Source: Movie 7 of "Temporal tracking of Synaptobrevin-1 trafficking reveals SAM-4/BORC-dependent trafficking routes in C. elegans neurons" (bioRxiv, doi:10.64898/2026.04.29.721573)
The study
The authors follow a newly made synaptic vesicle protein, Synaptobrevin-1 (SNB-1), in the touch receptor neurons of living C. elegans, asking which routes it takes from the endoplasmic reticulum (ER) to the axon and how quickly. They use the RUSH system: a streptavidin hook holds SNB-1 in the ER until the worm is fed biotin, which frees it.

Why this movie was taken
It is one of a pair of single-colour films of the major neurite of the PLM neuron, one before biotin and this one 20 min after biotin feeding. The animal is a wild-type larva (L4), raised without biotin and anaesthetised with tetramisole for imaging. Green is SNB-1::SBP::eGFP, the releasable reporter; there is no second marker. Single panel, spinning-disk microscope, 100x objective. Stated imaging rate 3.2 frames per second, playback 10 frames per second; no clock is printed. Scale bar 5 µm.

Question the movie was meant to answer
20 min after biotin feeding, is SNB-1 carried along the neurite, and if anything moves, in which direction and how often?

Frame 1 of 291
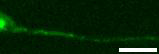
The PLM neuron, a touch receptor in the worm's tail, makes SNB-1 mostly in its cell body and must send it down a long anterior neurite to distant synapses. Newly made SNB-1, a membrane-anchored vesicle SNARE, normally leaves the ER, passes through the Golgi and is sorted into carriers. In these neurons, earlier work shows that the kinesin-3 UNC-104 hauls synaptic vesicle precursors outward along microtubules whose plus ends mostly point away from the soma, while dynein can bring cargo back. Here biotin has displaced SNB-1::SBP::eGFP from its streptavidin hook for about 20 min, so the film tests whether freed protein has entered moving carriers.

At this moment most visible reporter is still in what is evidently the cell body at the field's edge, with an intense core that could be ER, Golgi or both; without a second marker they cannot be separated. The neurite already contains SNB-1: a nearly continuous stretch, about 5 µm long, lies close to the soma, and fainter, uneven signal continues beyond it. The continuous part may be protein in axonal ER or unresolved carriers, and the brighter grains are candidate vesicles. Some of this could predate release, and one frame cannot show motion or direction.

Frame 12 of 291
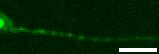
SNB-1 in the proximal neurite now looks like a row of separate carriers, most parked and one probably leaving. Over about 3.4 s at the stated rate, the 5 µm stretch near the soma dims and breaks into grains. This weakens the idea that it was all uniform axonal ER and fits crowded or elongated carriers, although a faint continuous signal remains between the grains.

One bright deposit within this stretch hardly moves, and another just outside the soma sharpens and fades almost in place. Both are probably paused vesicles or anchored membrane. At the stretch's distal end, a grain holds still for about 2 s, then shifts outward through successive positions, covering about 1 µm in the last 1.25 s. That is near 0.8 µm/s, within the 0.5–1.5 µm/s usual for plus-end-directed kinesins (PMC4199485), so UNC-104 is a plausible motor. Fainter signal had already lain along this path, but the stepwise advance makes simple brightening of a stationary deposit less likely. No clear retrograde run is visible.

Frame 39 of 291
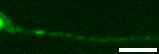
SNB-1 carriers are moving outward past others that stay parked over these 8.4 s. The grain that left its place in the last note keeps going, advancing about 4 µm farther in 5 s before it is lost. Near 0.8 µm/s and almost steady, this is an anterograde run that fits UNC-104.

A second carrier leaves the distal side of the proximal deposit about 2.5 s into the interval and is at the bend some 4.5 s later. It covers about 5.6 µm by the end, at just over 0.9 µm/s, so the deposit releases membrane as well as holding it. The deposit itself shortens, shows two close grains near the end, then becomes a single brighter spot. Carriers have probably gathered there, perhaps where microtubules end or membrane is crowded, although a small focus change could also brighten it. One grain between soma and deposit edges outward and disappears within about 1.2 s, probably into the deposit.

Another grain near the bend stays close to its position, and the soma's core keeps its large pool. No retrograde run can be followed.

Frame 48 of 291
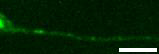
SNB-1 is moving both ways through the proximal neurite. A grain leaves the soma-facing side of the deposit and runs back to the soma, covering about 4 µm in 2 s through successive positions in every frame. At about 2 µm/s it is faster than the outward runs so far, and dynein is the likely motor, since microtubule minus ends mostly point toward the soma. In these neurons, synaptic vesicle proteins that share carriers with lysosomal proteins mostly travel retrogrademente and stay near the soma (PMC11081264), so this could be such a carrier; no marker here tells.

As it passes the soma's neck, a slower grain moves outward from there, about 0.7 µm in the last second, so some carriers are also entering the neurite. The large proximal deposit stays put, changing shape and dimming slightly, so it has not emptied.

Farther out, the carrier that came from the deposit pauses for about 1 s beyond the bend and then creeps on. Ahead of it, another moves outward near 0.7 µm/s, so the two brighter grains about 3.5 µm apart at the end are both travelling cargo.

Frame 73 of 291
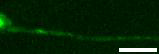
SNB-1 is riding anterograde carriers along the whole visible neurite, with several runs at once. Beyond the bend, the carrier that had paused in the last note covers about 6 µm in 7.2 s, then stops short of the parked far grain and slips back slightly. That is near 0.85 µm/s, which fits UNC-104 pulling toward microtubule plus ends, and its unbroken advance makes separate carriers flickering in sequence unlikely. Ahead of it, a fainter carrier travels on and leaves the field.

Closer to the soma, the grain that had entered from the neck halts just short of the proximal deposit for about 1.5 s. Signal then continues through and about 2.5 µm beyond the deposit at roughly 1.1 µm/s, so cargo probably pauses there and passes. Another grain leaves the neck and reaches the same spot by the end. The deposit shortens from its soma-facing side but stays bright, while the stretch just beyond it gains signal.

The far grain stays put, so pausing and movement coexist. The soma keeps its large pool, and no sustained retrograde run can be followed.

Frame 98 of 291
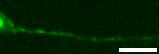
SNB-1 now makes its fastest long run so far, while another carrier reverses in the outer neurite. Starting beyond the deposit, a grain passes the bend and advances about 6.3 µm in 5.3 s. At roughly 1.2 µm/s it is still within reach of UNC-104, and it moves through the parked grains without stopping.

Farther out, the carrier that had just stopped slips back about 1.2 µm toward the soma in 1.6 s, then turns and moves outward again about 2 µm in 2.8 s until it merges with the parked far grain. Such a reversal suggests that the cargo carries opposing motors, probably UNC-104 and dynein, or that it let go of one track and took another. Whether it stops at the far grain or passes through is unresolved.

The proximal deposit stays fixed for the whole 7.8 s while its brightness varies, so it is probably anchored or stalled membrane. On its distal side, reporter seems to creep outward by about 1.3 µm over 5.6 s, much slower than a run. Signal at the soma's neck gains near the end without a traceable exit.

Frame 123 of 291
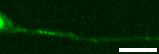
SNB-1 is probably passing through the proximal deposit, which makes it look less like a fixed endpoint and more like a busy stall site. A grain at the soma's neck moves outward through successive positions, covering 3 µm in 2.8 s at about 1.1 µm/s, and the deposit brightens as it arrives. About 1.6 s later a grain emerges on the distal side and moves roughly 1 µm in 1.25 s before stopping. One carrier probably entered, paused and left, though the deposit already held membrane, so the one leaving could be another.

By the end, the deposit has dimmed and become the first of three close grains, perhaps tubules or clustered vesicles that have separated.

Farther out, the fast run of the last note continues at about 1.2 µm/s until it leaves the field, so it passed the far grain rather than stopping. A second carrier behind it advances about 3 µm in 4 s toward that grain, whose site stays occupied. These runs fit UNC-104. No sustained retrograde run can be followed, and the soma keeps its large pool.

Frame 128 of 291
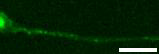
SNB-1 is probably entering the neurite from the soma's neck again. In the last 0.6 s of this 1.6 s interval, the neck grain stretches outward, and a second grain then lies about 0.5 µm farther along while the first keeps its place. One carrier may have pulled away at just under 1 µm/s, within UNC-104's range, leaving other membrane behind. Faint signal filled the gap just before, however, so a dim carrier already there could simply have brightened.

The proximal deposit dims but persists as two grains about 0.7 µm apart, probably separate stalled carriers. The grain that had emerged beyond it loses its brightness within 0.3 s as its soma-side neighbour brightens, about 0.6 µm nearer the soma. This is probably a short retrograde step that brings the carrier back to the edge of the stall site, where it then holds. The neighbour was already present and the compression is blocky, so a flicker is not excluded. Past the bend and at the far end, grains remain parked.

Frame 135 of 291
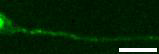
SNB-1 at the far end of the visible neurite is probably on the move again after a pause. The parked carrier there holds its place for about 0.9 s, then shifts about 0.6 µm outward over the next second and slows, leaving its old site dimmer. That short step, near 0.6 µm/s, fits UNC-104 re-engaging the microtubule. It makes this site look more like a pausing place than an endpoint, though it does not tell us whether this is the carrier that arrived earlier.

Near the soma, the grain that had pulled ahead of the neck grain advances about 0.3 µm in 0.6 s, then stops just short of the proximal deposit, consistent with crowding there. The deposit's distal grain persists until the last 0.6 s and then fades with no traceable exit, so departure or defocus are both possible. At the bend, a parked carrier stretches slightly outward, too little to count as a run. No retrograde run is visible, and the soma keeps its pool.

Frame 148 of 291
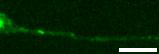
SNB-1 carriers are bunching at the proximal stall site while one leaves the bend on a clear anterograde run. A grain that had just stretched outward at the bend advances about 2.7 µm in 3.75 s. It passes a parked carrier, which brightens while the two overlap, and goes on as an elongated spot. Near 0.7 µm/s with no reversal, this fits UNC-104, and it shows that the bend holds cargo only for a time.

At the deposit, the two grains about 1 µm apart give way to one brighter spot within the first 0.6 s. The soma-side carrier has probably closed on the stalled one. A smaller grain about 0.8 µm distal holds still for roughly 2 s. In the last second the deposit stretches some 0.4 µm outward while that grain fades into it, so stalled membrane may be starting to move, or the grain may have slipped back.

The carrier nearest the neck stays put, as do the other carriers at the bend. The far carrier settles about 0.2 µm back toward the soma, so its outward step did not clearly begin a sustained run. A second grain is visible beyond it at the end, of unknown origin.

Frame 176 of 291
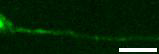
SNB-1 travels both ways in this 8.8 s interval. Past the bend, the carrier that was already running covers another 7.4 µm in 8.4 s and leaves the field, the brightest and longest anterograde run so far. Its near-steady 0.9 µm/s fits UNC-104. The far carrier also edges outward about 1.2 µm, and its pausing site empties.

Near the soma, membrane goes the other way. A grain appears on the soma-facing side of the deposit as that side dims, then runs about 4 µm back into the soma in 2.5 s. At roughly 1.6 µm/s it is faster than the outward runs and was probably pulled by dynein. It may be a carrier sorted for return, for example one shared with lysosomal proteins, which in these neurons stay near the soma and mostly move retrogradely (PMC11081264). An outward-moving grain reached the same place just before, so that carrier may instead have turned round.

In the last 1.5 s reporter moves outward again from the neck, and carriers and deposit form an almost continuous stretch. The deposit has spread and dimmed, partly because membrane left it.

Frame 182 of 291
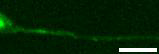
SNB-1 carriers are probably still packing into the proximal stall site, with little net transport in these 1.9 s. The carrier just short of the deposit holds still for roughly 1.3 s. Its separate signal is then lost as the deposit's soma-facing side lengthens, as if it had closed the last 0.4 µm under UNC-104. The stretch nearer the soma dims meanwhile, so last note's inflow has either moved on or slipped out of focus. The deposit itself holds position, and no carrier visibly leaves it.

At the bend, reporter reaches about 0.5 µm farther out within 0.6 s and then stops there, a short anterograde step at most. The carrier beyond it stays parked. Farther out, an elongated patch becomes a fainter spot at its soma-facing end. Loss of its outer part explains this as well as a small backward shift, so it is not a retrograde run. The soma keeps its large pool.

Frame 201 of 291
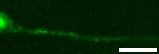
SNB-1 is leaving the proximal deposit on an anterograde carrier, although most cargo keeps its place over these 5.9 s. The deposit first gathers into a compact bright spot on its outer side. A fainter grain then moves outward from there, crosses the bend and covers about 6.3 µm in 5 s. At roughly 1.25 µm/s it is among the faster runs, still within reach of UNC-104. It is dim and passes several occupied sites, so it shows mainly as a steady succession of brightenings rather than as one bright spot.

The deposit lengthens toward the soma and dims, then ends as two close grains, so membrane stays behind. Reporter between deposit and bend strengthens midway, as the carrier passes, and later looks patchier.

The carriers parked at the bend and beyond it stay almost in place. Near the far end, a weak signal probably advances about 2 µm in 2.8 s and leaves the field, a second outward run. A faint patch at the neck becomes more compact but does not advance, so no new entry is established. No retrograde run can be followed, and the soma keeps its large pool.

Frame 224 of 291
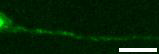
SNB-1 is leaving the proximal stall site on an anterograde carrier, the brightest departure so far. For roughly 5 s of this 7.2 s interval, the deposit holds its place and gathers into a brighter outer spot. A grain then separates from it and moves about 2.3 µm in 2.5 s, ending near the bend. Its steady 0.9 µm/s fits UNC-104 re-engaging and strengthens the case for a pausing site that releases cargo. Membrane left behind shows that the deposit has not emptied.

Past the bend, the faint carrier that left the deposit earlier advances another 2 µm and then stalls, while a grain farther out runs about 2.5 µm in 2.8 s. One carrier between bend and stall stays parked. Runs and pauses thus alternate along the same stretch.

At the soma's neck, a new grain edges outward in the last 2.2 s, close to 0.9 µm/s, beside one that stays there. It is dim against the soma, but its steady shift makes entry into the neurite probable. No retrograde run can be followed.

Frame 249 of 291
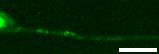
SNB-1 is travelling from the soma's neck to the bend, the longest path yet through the crowded proximal neurite. The grain that had edged out of the neck advances about 6.3 µm in 7.8 s, through the proximal deposit and on to the second stall site near the bend. Near 0.8 µm/s without a long stop, it fits UNC-104, and it shows that cargo can pass the deposit. Where it crosses that bright membrane it cannot be told apart, so a handover between carriers is possible.

At the bend, the carrier that left the deposit in the last note has stopped and holds within about 0.3 µm as a bright spot. A dimmer grain reaches it more slowly, about 2 µm in 3.75 s. Motors may have detached, or the cargo may have met crowded membrane or a microtubule end. The deposit keeps its place, dims midway and then shows two grains about 0.8 µm apart.

Past the bend, three grains mostly stay parked, but the outer run of the last note leaves the field, and a second carrier follows it about 5.5 µm in 5 s. No retrograde run can be followed.

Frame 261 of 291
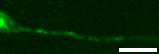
SNB-1 is leaving the bend stall site on an anterograde carrier, while the brightest membrane there stays behind. In this 3.75 s interval, the carrier that had come up from the proximal neurite halts for about 1.3 s beside the stalled spot. A grain then separates on the distal side and moves about 1.4 µm in the last 1.6 s. Near 0.9 µm/s, this fits UNC-104 re-engaging after a pause. Because the site is crowded, the carrier leaving need not be the one that arrived.

The dominant spot itself stays within about 0.2 µm for some 2.5 s, spreads outward, and ends roughly 0.5 µm farther along, where a weaker grain already lay. Stalled membrane may have crept forward, or the outer grain may simply have become the brighter one.

The proximal deposit keeps its two grains, now slightly closer together, and the outer carrier brightens nearly in place, so most cargo remains paused. At the soma's neck, signal reaches about 1 µm farther out in the last 0.6 s, a possible new entry. No retrograde run can be followed, and the soma's pool persists.

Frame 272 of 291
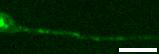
SNB-1 is entering the neurite again, in a well-tracked exit from the soma's neck. Early in this 3.4 s interval, diffuse reporter at the neck sharpens into one grain, which then shifts outward in successive steps covering about 1.6 µm in 2.5 s. At roughly 0.65 µm/s it is slower than most earlier runs, perhaps because the carrier is still engaging its track. A second grain lies behind it at the end, near the starting site, so a queue may be forming. The farther reach in last note did not persist and is poor evidence for entry.

Past the bend, the carrier that has just left the stall site runs on, about 2.8 µm in 3.4 s, passing a parked grain. A second, fainter one sets off behind it midway and has moved about 1 µm by the end. Both fit UNC-104. The stalled spot itself moves about 0.7 µm outward within roughly 1 s, then stops and dims, so it is not the source of the carriers seen beyond it.

The proximal deposit keeps its two-grain arrangement. No retrograde run can be followed, and the soma's pool persists.

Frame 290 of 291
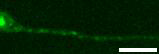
SNB-1 is queueing near the soma while carriers run along the rest of the neurite. The carrier that left the neck advances about 0.5 µm within roughly 2.8 s, then holds just short of the proximal deposit, a stopping place used before. Behind it, a small spot beside the soma's bright core edges about 0.6 µm neckward over 5.6 s. Near 0.1 µm/s, it could be a post-Golgi carrier not yet on an axonal track, or a moving Golgi or ER element.

The outer carrier pauses for under a second at a parked grain, then covers another 3.4 µm in 3.75 s. A second follows about 2 µm behind at near 1 µm/s. Between deposit and bend, two short runs of 1.3 and 1.7 µm head outward, the first ending at the bend, where a compact bright spot persists. The deposit's two grains blur together.

Across the film, traffic is mostly anterograde at about 0.7–1.2 µm/s, consistent with UNC-104, with two clear retrograde runs into the soma at 1.5–2 µm/s and a few short reversals. Without a second marker, carrier identity remains open.

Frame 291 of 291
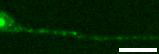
SNB-1 shows little resolvable transport in this last 0.3 s. A carrier at the 0.8–1 µm/s of the earlier probable UNC-104 runs would cover only about 0.3 µm, and most stay closer than that to their places: the one waiting short of the proximal deposit, the deposit itself and the grain just before the bend. The bright spot at the bend lies perhaps 0.2 µm farther out, too little to call a release.

Grains between deposit and bend, and in the outer neurite, become more distinct together, which suggests cargo coming into clearer view (focus or compression) rather than new arrivals. The outer one that now stands out lies about 0.3 µm beyond its place one frame earlier. That is the step expected of the following carrier from the last note, so it is probably still running, although a single step cannot prove it.

The soma's small spot holds position, but the grains at its neck change pattern within this single frame, so no queue can be read from them here.

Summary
PLM makes SNB-1 in its cell body and exports it into a long neurite. Here biotin has freed SNB-1 from its ER hook for 20 min, and reporter already lies along the visible neurite at 0 s, while a large, unidentified pool stays in the soma throughout the roughly 91 s film. The initially continuous proximal signal resolves into grains by about 3 s, a mixture of paused carriers, moving carriers and fainter membrane.

Carriers run outward through the whole film at about 0.7–1.2 µm/s, past others that stay parked. The longest outward paths cover 11–19 µm: from the deposit to the outer neurite at 5–22 s, through the bend at 25–35 s and 40–54 s, and from the soma's neck almost to the end of the field at 67–90 s, with pauses at crowded sites where one carrier may hand over to another. Twice a carrier runs back from near the proximal deposit into the soma, at 13–15 s and 52–54 s, at 1.5–2 µm/s. These speeds and directions fit UNC-104 outward and dynein inward, though this film does not identify the motors.

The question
Yes. SNB-1 is carried along the neurite, mostly away from the soma. About 15 to 18 outward runs of at least 1.5 µm can be followed in 91 s over about 19 µm of neurite, or some 10 to 12 per minute, against two clear retrograde runs (before frames 48 and 176) and a few short reversals (around frames 71–78 and 122–124). The counts are approximate: dim runs may be missed, and one that pauses may be counted twice. In the companion film before biotin, the neurite carries a dim, nearly even signal with no comparable long run, although outward runs as bright as those here would stand out. That supports release by biotin as the cause, with the caution that it is a different animal, possibly displayed differently.

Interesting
1. Carriers repeatedly stop at two places, about 4 µm from the soma and near the bend, yet others pass straight through. In other *C. elegans* neurons most pauses of vesicle precursors occur at microtubule ends (PMC7873188); crowding or anchored membrane could also hold them. Repeated occupancy is fairly sure, the cause is not. Imaging with a microtubule-end marker, and in microtubule mutants, would test it.

2. Both full retrograde runs start near the proximal deposit, end in the soma and are faster than the outward ones. In these neurons, synaptic vesicle proteins also travel with lysosomal proteins in carriers that stay near the soma and move mostly retrogradely (PMC11081264), so the deposit may be a place from which such carriers are returned. My confidence is low with two events. A lysosomal marker such as CTNS-1 beside SNB-1, and dynein mutants, would test it.

3. Faint, nearly continuous reporter persists between grains (frame 249, for example), and a similar even signal fills the neurite before biotin. It could be SNB-1 in axonal ER or plasma membrane, or unresolved carriers and blur; presence before release favours hooked protein in axonal ER. My confidence is low to moderate. An ER marker and photobleaching of the stretch could distinguish these.

